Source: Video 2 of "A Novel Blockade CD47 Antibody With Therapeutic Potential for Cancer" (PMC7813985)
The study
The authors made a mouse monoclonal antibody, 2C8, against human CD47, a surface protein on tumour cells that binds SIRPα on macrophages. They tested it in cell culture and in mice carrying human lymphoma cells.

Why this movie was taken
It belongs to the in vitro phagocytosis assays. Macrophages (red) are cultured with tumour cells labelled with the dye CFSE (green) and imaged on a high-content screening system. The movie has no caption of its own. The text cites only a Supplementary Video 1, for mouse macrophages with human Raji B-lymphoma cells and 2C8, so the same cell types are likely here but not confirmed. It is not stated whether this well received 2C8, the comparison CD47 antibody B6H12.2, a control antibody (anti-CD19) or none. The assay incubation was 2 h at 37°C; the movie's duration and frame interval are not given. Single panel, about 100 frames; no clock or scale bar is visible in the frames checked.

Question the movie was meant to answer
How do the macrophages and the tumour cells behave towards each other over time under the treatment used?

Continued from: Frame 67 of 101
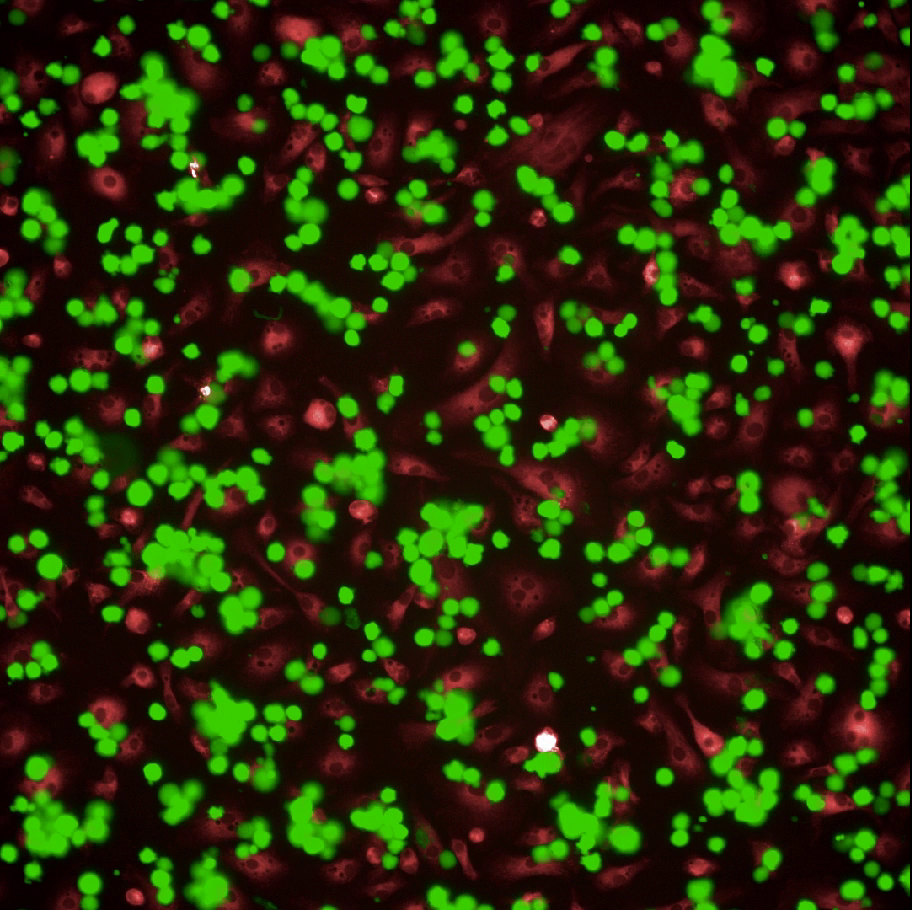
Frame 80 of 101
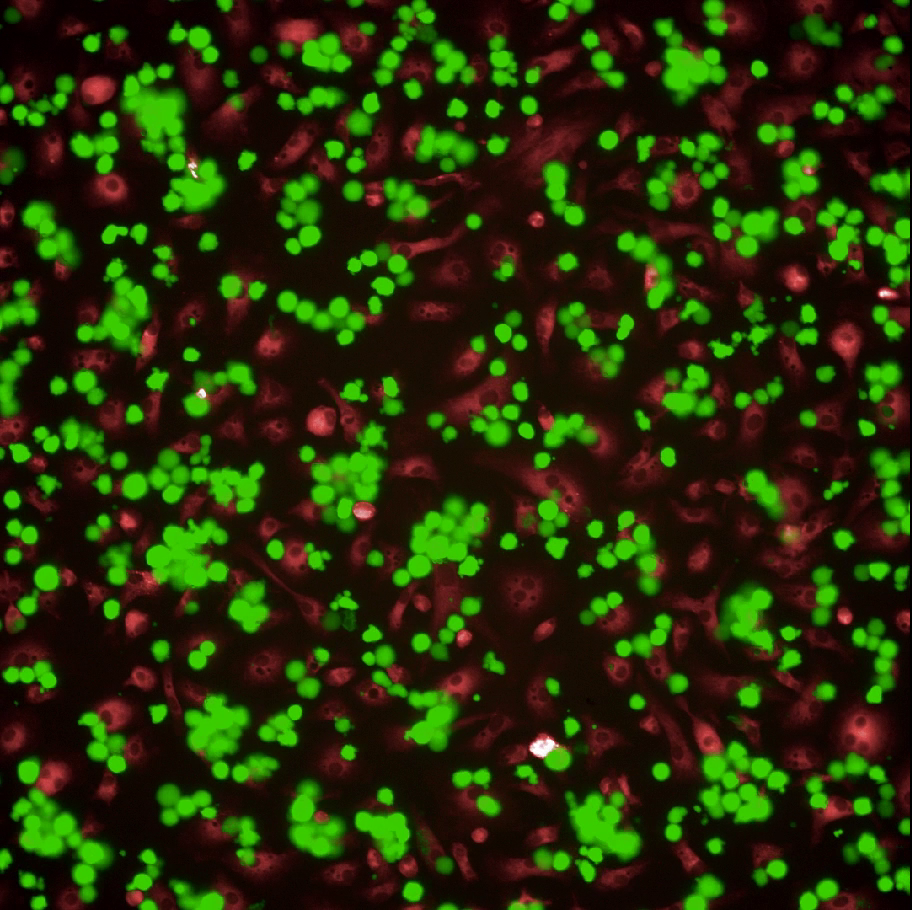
Tumour cells lose surface integrity across the layer. Outlines have grown steadily more lobed, to roughly four in ten single cells, and in the right upper half several cells now shed small CFSE-positive pieces. This looks like apoptotic blebbing and fragmentation; affected cells include some with no visible macrophage contact, so nibbling alone cannot explain it. Antibody-triggered death, light damage or culture stress could.

Macrophages take up some damaged material. Near the right edge, the dim remnant is now ringed by macrophage label in a dark, round pocket beside the nucleus: a second engulfment. At the left edge, a small macrophage spreads around its dim tumour cell, but closure is not yet clear. Bright neighbours of both stay outside.

The angular macrophage crosses the row again: a veil spreads on the far side, the nucleus follows between the two flanking cells, then that side contracts. Its movement is an oscillation, not lasting migration.

Tumour clumps at left and upper left fuse or round up. The very bright cell in the lower centre becomes ragged, which supports death, and another bright macrophage-labelled cell sinks into focus at the right, so detached macrophages are still settling.

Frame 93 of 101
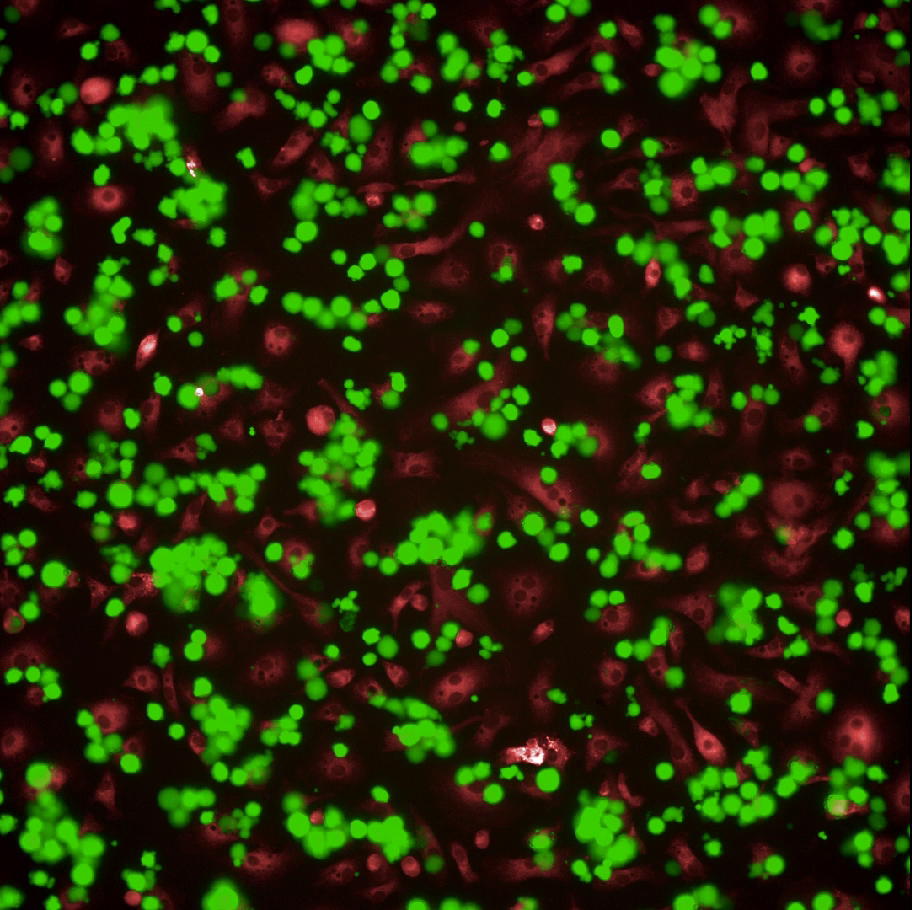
Death advances in both populations while clearance stays slow and selective. In the lower centre, the very bright macrophage-labelled cell breaks up early in the interval, then spreads into granules surrounded by a thin macrophage-labelled halo; a neighbour may be gathering the debris. In the right upper half, CFSE-positive pieces persist and some form ragged clusters, as expected of unremoved apoptotic bodies.

At the left edge, the small macrophage rounds up with its dim tumour cell now ringed by its cytoplasm, a third engulfment, while the bright tumour cell touching it stays outside. The right-edge macrophage also keeps its cargo. The CFSE thread shortens with one end over a macrophage, which may be drawing it in.

Other macrophages remain dynamic. One at the left, beside a tumour clump, rounds and brightens, then stretches into a spindle and shortens again, so brightness alone is a poor death marker. The angular macrophage holds its nucleus in the gap among three tumour cells and spreads cytoplasm to both sides without eating them.

At lower right, a pale patch of CFSE over a macrophage is a tumour cell that shifts around its margin, so it is probably attached, not inside.

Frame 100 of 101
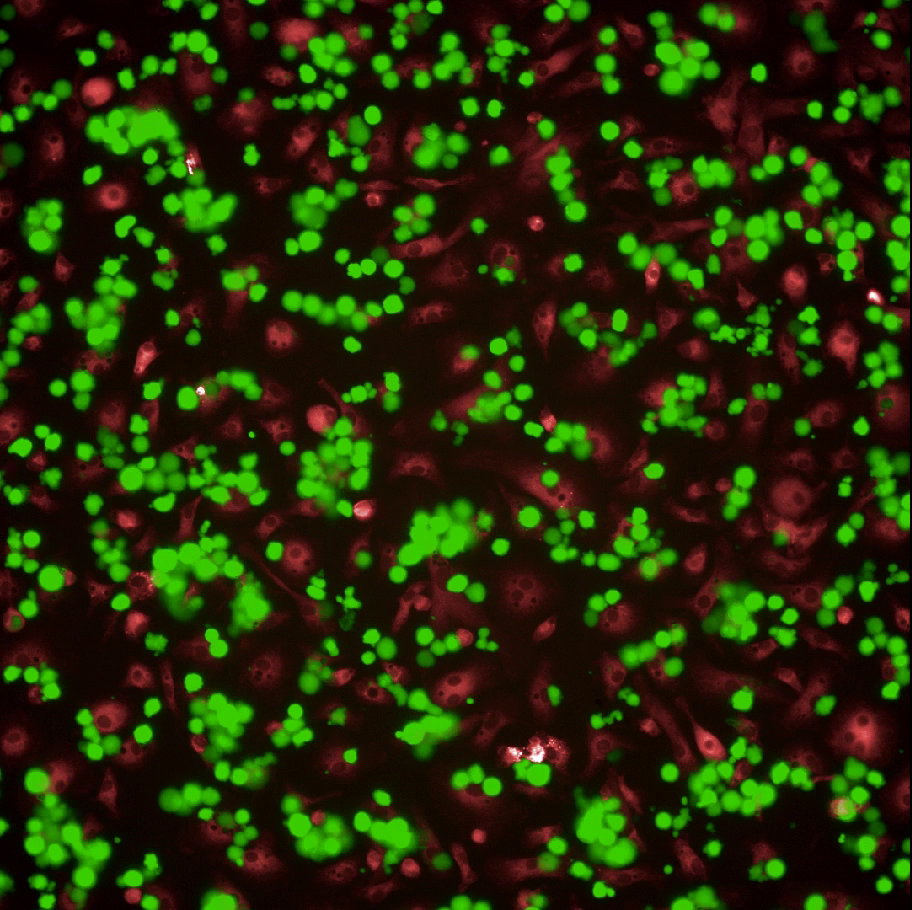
The culture ends with plentiful contact, continuing cell death and rare, selective engulfment. Most tumour cells remain separate, CFSE-bright bodies, about as many as when settling ended, so macrophages have made no visible dent in them. The three enclosed bodies, in the upper centre, near the right edge and at the left edge, all came from cells or remnants that were already dim, while bright neighbours on the same macrophages persist. The apoptotic pieces in the right upper half are still there, so even debris is cleared slowly.

The pale CFSE patch at lower right slides to its macrophage's margin, so it was probably a cell on the surface. In the lower centre, the granules of the dead cell split into two groups, one still within the macrophage-labelled halo.

The macrophage beside the left tumour clump shortens, then extends a blunt tail and dims, supporting contractile shape change rather than death. Tumour clumps still open and reshape, so their adhesions remain labile.

Without the treatment, sparing of bright cells could mean an intact CD47 brake or simply no "eat me" signal.

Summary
Macrophages weigh "eat me" signals, such as antibody Fc binding Fcγ receptors, against the CD47–SIRPα brake, which activates phosphatases that restrain myosin at the phagocytic contact (PMC7520676). Times are frame numbers because the interval is unknown.

CFSE-filled tumour cells settle onto an adherent macrophage layer, rising from about 130 to 440 by frame 25, then hold near 430–470 to the end. They gather into rows, rosettes and clumps that tighten and reopen. Most macrophages leave them alone. Three engulfments can be followed, all of dim cells or remnants: in the upper centre (met at 25, enclosed by 29, dimmed by half by about 47), near the right edge (wrapped from 57, enclosed by about 72) and at the left edge (met by 64, enclosed by about 87–90).

One macrophage in the left upper half repeatedly probes a tumour-cell row: a veil at 31–33, crossings around 51–57 and 75–79, a return between, and a nucleus held in the gap from 81. Tumour outlines grow steadily more ragged, from about one in ten single cells to four in ten by 80, and pieces in the right upper half remain at 100. A bright, probably dying macrophage-labelled cell sinks into view at 37 and has broken up by 93.

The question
Macrophages touch, probe and crawl past bright, intact tumour cells and rarely eat them, but they do engulf a few that already look damaged (29, 72, 90). The number of bright tumour bodies does not fall. The paper's other movie, probably the 2C8 well, looks very different: a similar number settles, then separate CFSE bodies fall from about 460 to 175 as macrophages fill with tumour cells that were bright when taken. This well therefore behaves like one without effective antibody-driven uptake, perhaps a control; that is inference, because neither movie's treatment is confirmed here. Uptake hidden under clumps cannot be excluded.

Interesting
Macrophages eat dim tumour cells while refusing bright ones on the same body (25–100). I am confident of the three enclosures, less so that the prey was dead beforehand. The engulfing machinery works, so sparing comes from the signals: an intact CD47 brake, or no Fc signal. In other B-cell lines, blocking CD47 was not enough and uptake needed the antibody's Fc end (PMC5617392). Compare whole antibody, Fab and none, with annexin V to mark dying prey and a pH-sensitive dye to confirm phagosomes.

Tumour cells become ragged and fragment, some without visible macrophage contact (80–100), and most pieces persist. I am sure of the fragmentation, unsure of apoptosis. CD47 ligation can kill some leukaemia cells directly (PMC5945676), yet anti-CD47 alone did not kill the B-cell line tested in PMC5617392, so light or culture stress is as likely. Omit macrophages, add a caspase reporter and include unimaged wells.

Tumour cells assemble into clumps that keep rearranging (23–100). Clumping could shield inner cells or reflect antibody cross-linking. I am confident about the clumping, not its cause. Test with Fab, and block lymphocyte adhesion molecules such as LFA-1.

